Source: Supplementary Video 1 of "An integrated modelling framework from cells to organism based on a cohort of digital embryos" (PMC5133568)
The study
The authors image five live, normally developing Paracentrotus lividus (sea urchin) embryos by two-photon microscopy, reconstruct their cells and lineages automatically, and use the measurements to build statistical and mechanical models of early development.

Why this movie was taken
It displays raw and reconstructed data for one specimen, embryo 3, in Mov-IT software. mRNA injected at the one-cell stage labels nuclei (H2B-mCherry) and membranes (eGFP-HRAS). A: raw nuclei, volume rendering, lateral view, animal pole up; dots are detected nuclear centres. At the onset, membrane signal leaks into this channel. B: raw membranes, shown as cut sections, same dots. C and D: coloured surfaces of segmented cells; the available caption is cut off here, but D appears to be a cut-open view. Colours mark cell types assigned at the 32-cell stage and propagated along the lineage: mesomeres blue, macromeres red, large micromeres pink, small micromeres purple. Rescaled time runs from 4.56 to 8.65 h post-fertilisation; no clock or scale bar is visible.

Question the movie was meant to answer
How do cell number, shape, contacts and the arrangement of the four cell types change over this period?

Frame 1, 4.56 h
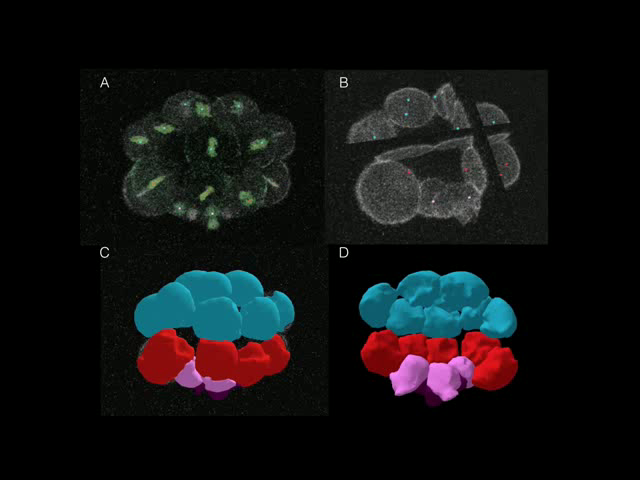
A sea urchin embryo at about the 32-cell stage is cleaving: a fixed volume of egg cytoplasm is being divided into ever more, smaller cells without growth. Its cells are stacked along the animal-vegetal axis, with mesomeres over the animal half, larger macromeres below, then large micromeres, and small micromeres at the vegetal pole. From other work, mesomeres give mainly ectoderm, macromeres give endoderm, non-skeletogenic mesoderm and some ectoderm, large micromeres build the skeleton, and small micromeres divide slowly and contribute to the germ line. H2B-mCherry follows chromatin and eGFP-HRAS outlines the cells, so the movie can test how division timing, shape and contacts turn this loose cluster into an epithelium.

At the start, many mesomeres and macromeres are in mitosis, probably entering the sixth cleavage: their chromatin is packed into short, dense bars, as expected of metaphase plates seen edge-on. The micromeres' chromatin is rounder and more diffuse, suggesting that they are out of step, as is known for this lineage. The cells bulge outward, and the cut membranes show a nearly spherical macromere, consistent with mitotic rounding and weak adhesion. They surround a central space, the early blastocoel. The gaps between reconstructed tiers partly reflect incomplete segmentation.

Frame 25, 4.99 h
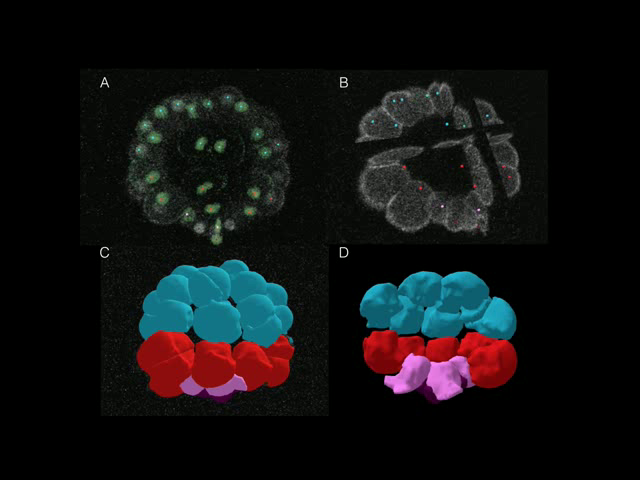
The mesomeres and macromeres have now gone through the sixth cleavage. Their dense chromatin bars have been replaced by pairs of rounded nuclei, consistent with decondensation after anaphase. The mesomeres on one side separate their chromatin first, while other mesomeres and several macromeres still hold bars, so the wave is not fully synchronous. A large macromere in the cut membranes is now two broad cells pressed together, one nearer the vegetal pole. This fits the known split into veg1 (upper) and veg2 (lower) tiers, which later receive different signals and take different fates.

The daughters are smaller and stay side by side around the blastocoel, so division adds cells to the wall rather than filling the cavity, and the outline becomes rounder. The vegetal micromeres have no clear new daughters, supporting their delayed cycle; one elongated chromatin mass there may mark a large micromere entering mitosis. No change appears before about 4.8 h, possibly a held opening image, so mitotic duration cannot be measured here.

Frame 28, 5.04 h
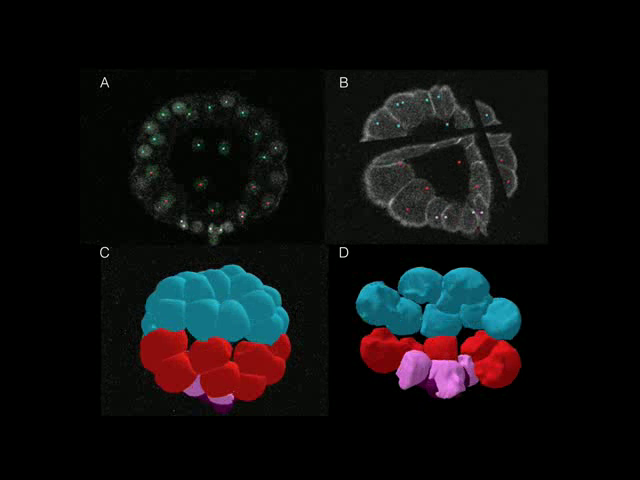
The large micromeres now appear to complete the delayed division suspected earlier: paired nuclear centres appear within this vegetal population, and the elongated chromatin mass near the pole has given way to separate, smaller signals. The small micromeres show no clear division, consistent with their known slow cycle.

The mesomeres and macromeres are leaving mitosis and settling into interphase. Their chromatin has become rounder and more diffuse, as expected when nuclear envelopes re-form and nuclei swell. Fading H2B-mCherry may partly be a display change. The reconstructed macromere belt now resolves into upper and lower daughters, strengthening the veg1/veg2 reading.

The daughters also press together: bulges flatten, boundaries straighten and gaps between mesomeres narrow around the still-open blastocoel. Falling mitotic cortical tension and renewed adhesion probably drive this tightening, an early step toward an epithelium, although the smoother surfaces may also reflect better segmentation.

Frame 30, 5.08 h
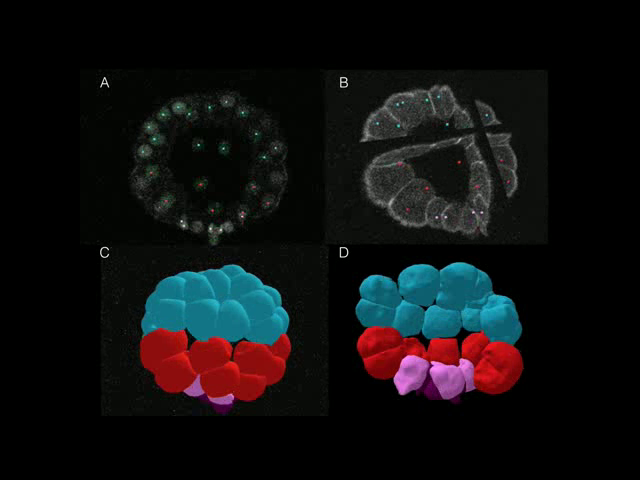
The embryo's own progress cannot be read over these few minutes, because the nuclear and membrane views hold one recorded image. Their lack of new divisions or shape changes is therefore not evidence of interphase rest. In that image the cells form a single-layered wall around an open blastocoel.

What becomes clearer is the product of the sixth cleavage inside the cut-open embryo. One mesomere on the flank now appears as two stacked cells meeting along a nearly flat contact, and the macromere below it is split across the animal-vegetal axis, supporting the veg1/veg2 separation. A fainter crease marks the opposite macromere. These boundaries appear abruptly while the raw signals stay fixed, and the cut-open reconstruction began to change well after the raw nuclei did, so it is showing divisions already finished rather than fresh furrows. It therefore shows who neighbours whom, but not when cells divided. The large micromeres show no clear new daughters there, so their completed division rests mainly on the paired nuclear centres, with some support from a membrane that now lies beside one pair in the cut section.

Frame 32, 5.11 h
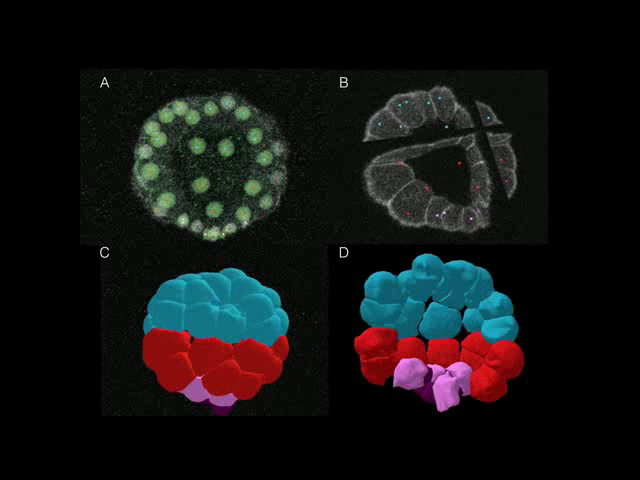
The mesomeres and macromeres are now clearly in interphase: their H2B-mCherry fills round, evenly stained nuclei with sharp edges, as expected once nuclear envelopes have re-formed and chromatin has spread out. They are probably replicating DNA for the next cleavage. Micromere nuclei are smaller, in keeping with their smaller cells. The sudden brightening includes the background, so it is at least partly a display change and does not measure histone import or nuclear growth.

At the vegetal pole, a tip that projected from the embryo, with nuclear signal in it, is now nearly flush with its outline. The cut membranes show compact, rounded micromeres with distinct boundaries, consistent with daughters settling after division and adhering to their neighbours. Elsewhere bulges flatten further around the open blastocoel, and the embryo's outline is much smoother than at the start, though the reshaped reconstructed cells partly reflect new segmentation.

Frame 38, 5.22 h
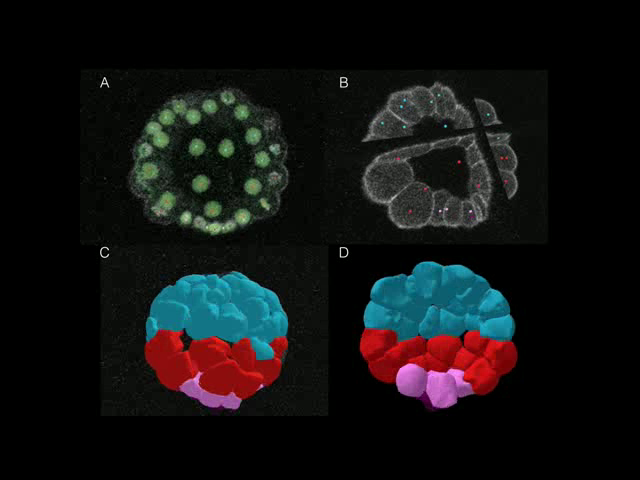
Cells on the flanks are starting the next, probably seventh, cleavage while most of the embryo remains in interphase. A vegetal flank nucleus, probably macromere-derived, has lost its round, even H2B-mCherry pattern and condensed into a short bar, as expected of a metaphase plate seen edge-on. Two nuclei above it are uneven and clumped, probably in prophase or prometaphase.

Cell shape changes with this. Chromatin condenses on that flank first, then the embryo's outline becomes scalloped there and on the opposite side, and the cut membranes show macromere descendants rounding up. Rising cortical tension at mitotic entry probably drives this, partly reversing the earlier flattening. The cells still enclose the blastocoel, so rounding does not break up the wall.

Paired centres in one flank cell cannot establish division without a visible furrow. New boundaries between reconstructed mesomeres, and the mesomere-labelled patch entering the macromere belt, probably reflect segmentation changes, since the raw nuclei show neither mesomere division nor migration.

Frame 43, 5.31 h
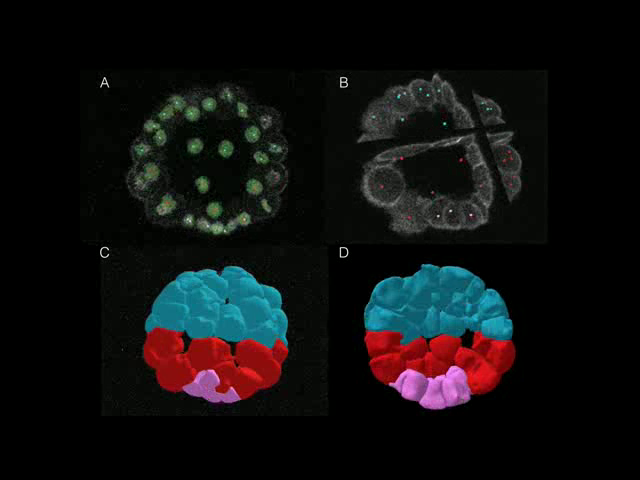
Entry into the next cleavage is spreading beyond the first flank cells. Many mesomere and macromere nuclei that filled smooth round outlines now carry smaller, uneven H2B-mCherry, as expected of chromatin condensing in prophase or prometaphase. The change is clearest around the embryo's sides, where an upper mesomere nucleus narrows to a compact body, while several nuclei nearer the centre of the view stay round and probably lag. The flank cell already holding a metaphase-like bar still holds it, so I see no anaphase yet. Spread-out mitotic entry suggests that cell-cycle timing is diverging between cells.

Cortical rounding probably accompanies this: a macromere descendant now has a nearly circular outline. Its vegetal neighbour loses its sharp edge and becomes ragged only in the last membrane view. That could be a cell changing shape as it divides or a grazing section, and is unlikely to be lost membrane. The general shift also limits any claim that the rounder micromeres changed shape.

The mesomere-labelled patch has vanished from the macromere belt without matching movement, supporting a segmentation error.

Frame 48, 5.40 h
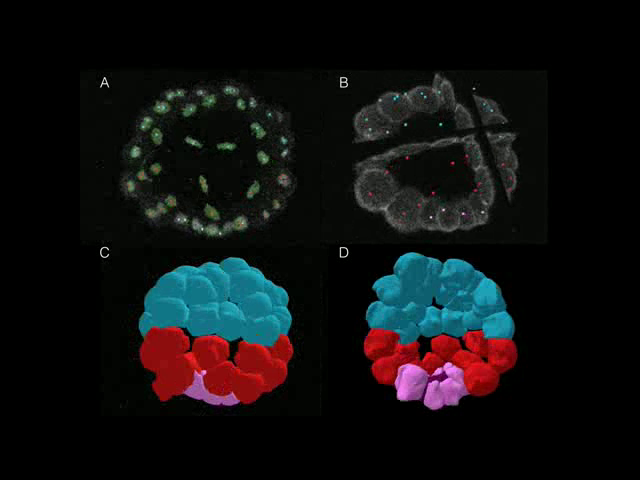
Mitosis now sweeps through most of the embryo, starting with the flanks. On the flank that condensed first, the macromere descendant's single bar is replaced near 5.33 h by two compact, separated masses, the first anaphase seen in this cleavage. By 5.40 h macromere descendants on the opposite flank also hold separated chromatin masses in place of clumped nuclei. The central cells follow: one macromere descendant condenses its chromatin into a bar while the two mesomeres above it still hold rounded, clumped nuclei; by the end these have bars too, as expected of metaphase plates seen edge-on. A macromere descendant nearer the vegetal pole still has ragged chromatin then, so vegetal cells do not simply enter mitosis first.

Mesomeres and macromere descendants also bulge outward, and gaps open between reconstructed neighbours, consistent with mitotic rounding loosening contacts. The blastocoel remains enclosed. In the cut wall the macromere descendant next to the first ragged one blurs in turn, and then both have clear, round outlines again. A blur that passes between cells while their neighbours' chromatin separates probably reflects division or a section grazing a new furrow, not membrane loss.

Small micromeres appear between the large micromeres in the cut-open embryo. Their abrupt exposure probably reflects changed segmentation, not division.

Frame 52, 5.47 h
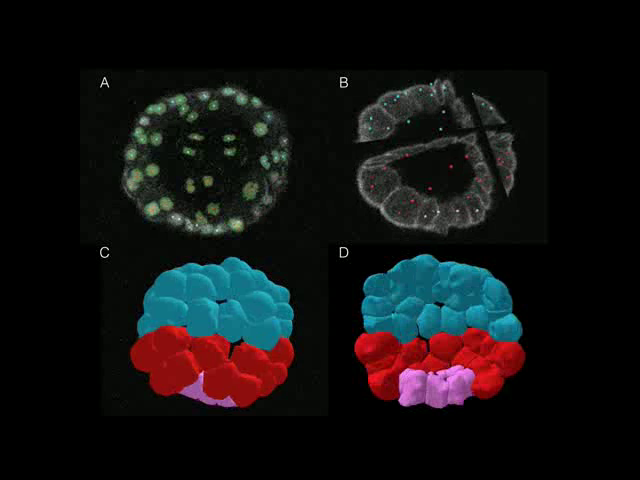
The lagging central cells now pull their chromatids apart. The central macromere descendant enters anaphase near 5.42 h, its single H2B-mCherry bar becoming two masses while both mesomeres above still hold metaphase bars; by the end each mesomere has also split its bar in two. For these three cells the order of condensation persists through mitosis, probably because it is set at mitotic entry. It is not a rule for the tier: a macromere descendant nearer the vegetal pole splits only when the mesomeres do, and another toward the flank still holds one broad chromatin mass.

Spindle direction differs too: the central macromere descendant's chromatin separates around the circumference, whereas each mesomere's separates along the animal-vegetal axis. Both axes lie in the wall, so daughters should extend the single layer around the blastocoel.

Flank cells that divided earlier now hold rounder, fuller nuclei, consistent with telophase or early interphase. The embryo's scalloped outline smooths and cut cells press together, probably as rounding tension falls and adhesion recovers. The central mesomeres' reconstructed surfaces show no matching new daughters, so cytokinesis there remains unproven.

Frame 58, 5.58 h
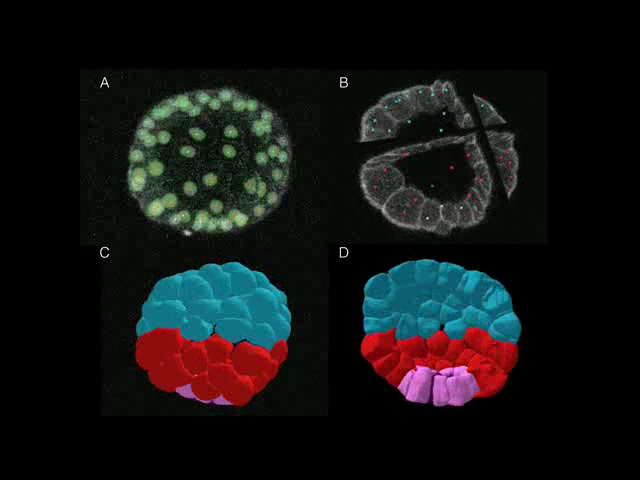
The lagging central cells complete their division and return to interphase. The central macromere descendant's two chromatin masses round up while those in the mesomeres above are still elongated; by the end all are full, round nuclei, consistent with re-formed envelopes and decondensed chromatin. Other macromere descendants are no earlier than the mesomeres: one nearer the vegetal pole still has small, uneven daughter masses as the mesomeres' separate, and one toward the flank is later still, its broad chromatin mass splitting in two and then becoming paired nuclei. Timing therefore varies from cell to cell within a tier.

Reconstructed surfaces now show daughters matching the chromatin axes, supplying the evidence for cytokinesis that was missing at 5.47 h. The central macromere descendant becomes two neighbours around the circumference, and the mesomeres become stacked pairs along the animal-vegetal axis. The wall gains cells without gaining a layer.

The outline becomes smoother and most gaps close around the open blastocoel, probably as cortical tension falls and adhesion recovers. The small micromeres' brief reappearance is segmentation flicker, and the late brightening includes background, so neither shows a change in those cells.

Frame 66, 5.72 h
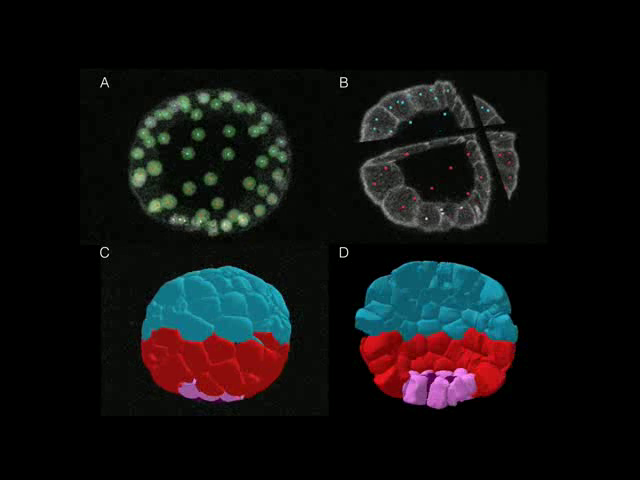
The mesomeres and macromere descendants are now in interphase across the embryo, including the late flank cell: its two daughter nuclei, still elongated at first, become round and move apart. H2B-mCherry now fills smooth, sharp-edged discs in nearly every nucleus in these tiers, so these cells are probably replicating DNA. Their nuclei otherwise barely move, so the daughters stay where division placed them.

The wall tightens as they settle. The outer scallops fade, and the last obvious gap, where mesomeres meet macromere descendants, closes in the reconstruction about midway, probably through renewed adhesion, though better segmentation may contribute. The blastocoel stays open.

The vegetal pole behaves differently. A small rounded cell bulging from the cut wall disappears from the profile, so it was drawn in or left the section. Large micromeres then look rounder, and closely paired centres appear near their boundary. This may be the start of their own delayed division, but I see no clear metaphase bar or new furrow.

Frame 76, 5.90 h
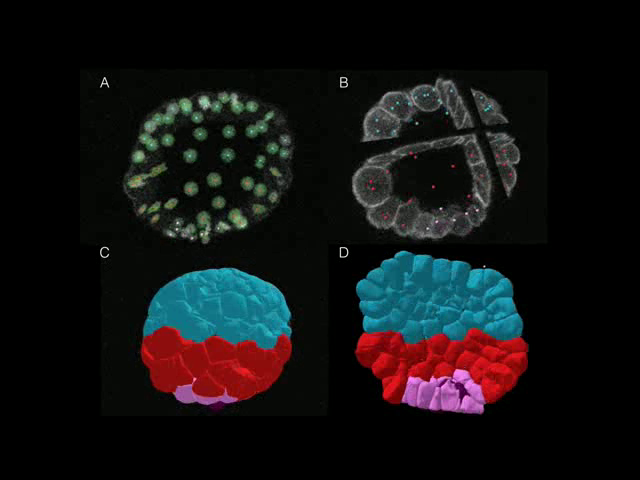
Macromere descendants on the flanks enter another round of cleavage while most cells remain in interphase. On one flank, H2B-mCherry first shrinks from round nuclei into bars, probably metaphase plates; nuclei nearer the vegetal pole stay full longer, then become several compact masses. This is the flank opposite the one that showed the first bar near 5.22 h, so the lead has changed sides. Chromatin here last separated by about 5.40 h and is separating again at about 5.90 h, so the cycle on this flank lasts roughly 30 minutes of labelled time, if these are the same lineages. A bar appears on the other flank only at about the same time or later. Central macromere descendants keep round nuclei, so the earlier asynchrony carries into this cycle.

In the cut membranes, a vegetal macromere descendant becomes ragged and then two cells with a new boundary between them, direct evidence of cytokinesis. Its upper neighbour is nearly circular and still undivided. Mesomeres bulge too, and one rounds up late, although most of their nuclei still look interphase.

The large micromeres probably complete the division suspected at 5.72 h: several smaller rounded cells and more nuclear centres replace a few large cells. Small micromeres become exposed among them without clear division. The newly distinct reconstructed mesomeres partly reflect segmentation changes.

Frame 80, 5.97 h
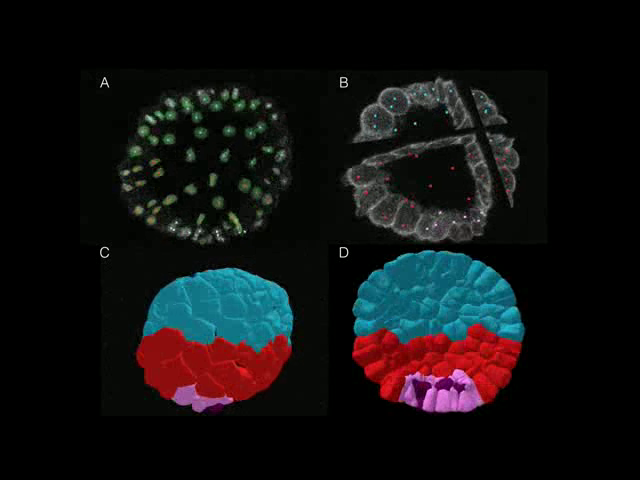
The division wave moves from the flanks into the embryo's centre. The macromere descendants that condensed first on one flank have finished separating their chromatin: H2B-mCherry bars give way to smaller, spaced masses, consistent with anaphase or telophase. In the cut membranes, the nearly circular, undivided macromere descendant noted at 5.90 h becomes two smaller cells with a boundary between them, direct evidence of cytokinesis. The mesomere that rounded up last is also replaced by smaller cells, while two neighbouring mesomeres still bulge.

The central cells condense only in the last view. One macromere descendant already holds a narrow bar while the two mesomeres above it are small and irregular, probably in prometaphase, and mesomeres nearer the animal pole stay round. This roughly repeats the vegetal-to-animal lag, but other macromere descendants also stay round, so tier alone does not set timing.

The divided cells remain in one layer around the open blastocoel. Small micromeres stay exposed among the large ones, without clear division.

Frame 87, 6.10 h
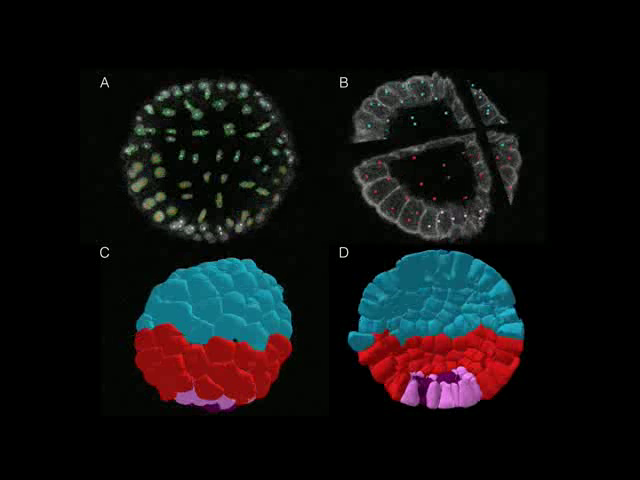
The central cells complete the chromatin split they were preparing. A macromere descendant's H2B-mCherry bar broadens, then becomes two masses, about 41 labelled minutes after its parent's anaphase near 5.42 h. The two mesomeres above split by the same final view, so the earlier lag between these cells is not resolved at this anaphase. Their animal-side sisters mostly still hold metaphase-like bars, and two macromere descendants that stayed round longest form bars only near the end, so even sisters differ in timing.

Sister mesomeres also differ in division axis. The vegetal sisters separate chromatin around the circumference, perpendicular to their parents' division, whereas the animal sisters' bars lie around the circumference, which sets them to split along the animal-vegetal axis again; one is already beginning to. Two neighbouring macromere descendants split at right angles to each other. All these axes lie in the wall, which spreads the single layer both ways.

On the early flank, nuclei swell into round interphase discs, and cut macromere descendants sit side by side as closely packed wedges. The bulging mesomeres become smaller, narrower cells, supporting cytokinesis. One reconstructed mesomere's abrupt protrusion is probably segmentation error.

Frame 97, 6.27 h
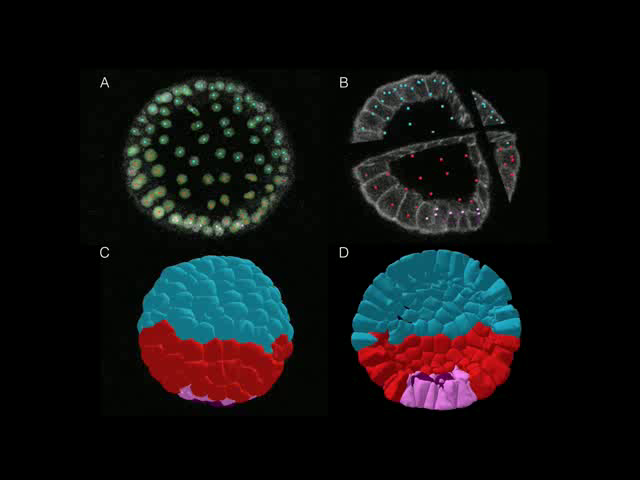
The embryo's wall cells finish this cleavage and settle back into interphase. The animal-side central mesomeres now split along the animal-vegetal axis, as their plates predicted, while their vegetal sisters have already separated around the circumference, so four daughters of each earlier mesomere spread in both directions within the wall. Their chromatin masses become small ovals and then round nuclei by about 6.26 h, consistent with re-formed envelopes. The macromere descendants that formed bars last split later, and two nuclei on that side are still narrow at the end, as is one mesomere nucleus near the animal pole. Here mesomeres overtake some macromere descendants, so tier alone does not set timing.

As the cells leave mitosis, they tighten into an epithelium. The scalloped outline becomes nearly smooth, and cut mesomeres stand as narrow wedges in one layer around the open blastocoel, probably through falling cortical tension and renewed lateral adhesion.

The micromeres follow: their ragged vegetal edge smooths, and upright lateral membranes resolve between them. Reconstructed large micromeres close most gaps between them, so the small micromeres become less exposed, without clear division. The small hole among reconstructed mesomeres has no matching membrane gap, so it is probably a segmentation error.

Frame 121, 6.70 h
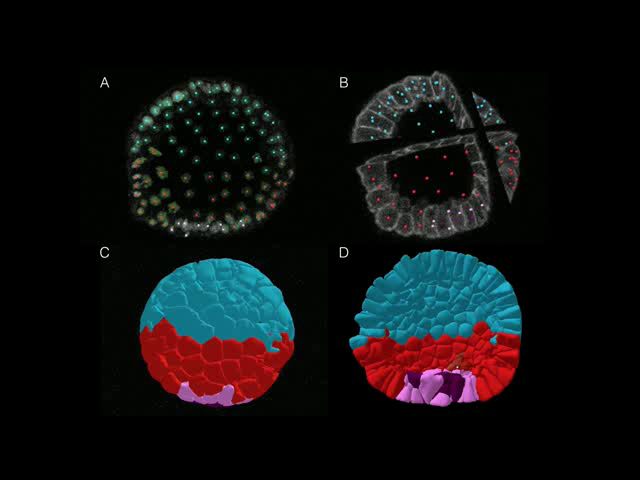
The wall cells spend most of this interval in interphase, and then macromere descendants begin the next cleavage ahead of most mesomeres. Nuclei stay round until about 6.49 h. In the cut membranes, a macromere descendant near the vegetal flank then rounds into a near-circle at about 6.52 h, and smaller rounded cells separated by new boundaries follow, supporting cytokinesis. By the end, several flank macromere-derived nuclei are ragged or barred, as expected of condensing or dividing chromatin, while most mesomere nuclei and central macromere nuclei still look round.

The same flank led the previous round, with bars at 5.81-5.90 h. Bars return there at 6.70 h, so the cycle has probably lengthened from roughly 30 to nearly 50 minutes of labelled time, if these are the same lineages. A likely reason is that the fast cleavage cycles are giving way to slower ones.

Most mesomeres remain tall, tightly packed wedges around the open blastocoel, although one or two near the animal pole begin to round, so mitotic rounding loosens the wall only locally. Large micromeres also keep their upright lateral membranes; their changing reconstructed shapes, and the extra exposure of small micromeres, probably reflect segmentation. The final overall H2B-mCherry dimming is probably partly a display change.

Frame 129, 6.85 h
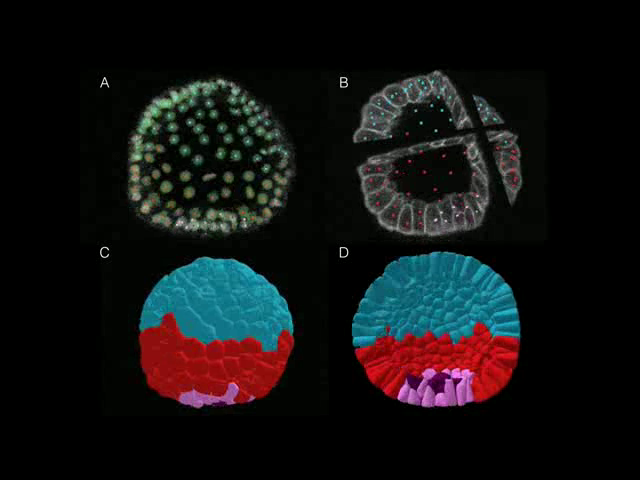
The division wave leaves the early flank and begins to reach the other tiers. Flank macromere descendants return to interphase: their ragged chromatin becomes round, even nuclei, and the rounded cells near the vegetal flank flatten into tall wedges as lateral contacts re-form. One central macromere descendant condenses its H2B-mCherry into a bar, probably a metaphase plate, while most of its neighbours stay round. Its position makes it one of the daughters that separated near 6.10 h, so its cycle already exceeds 45 labelled minutes, compared with about 41 in the cycle before, supporting the slowing suggested earlier.

Mesomeres follow: several cut ones change from wedges to near-circles, as expected at mitotic entry, although most central mesomere nuclei still look interphase.

Large micromeres probably divide too. Their vegetal surface bulges and lateral boundaries blur around 6.76 h, then narrow upright cells resolve, matching the change from a few broad reconstructed cells to more slender ones. Small micromeres show no clear division. The general nuclear brightening is probably a display change.

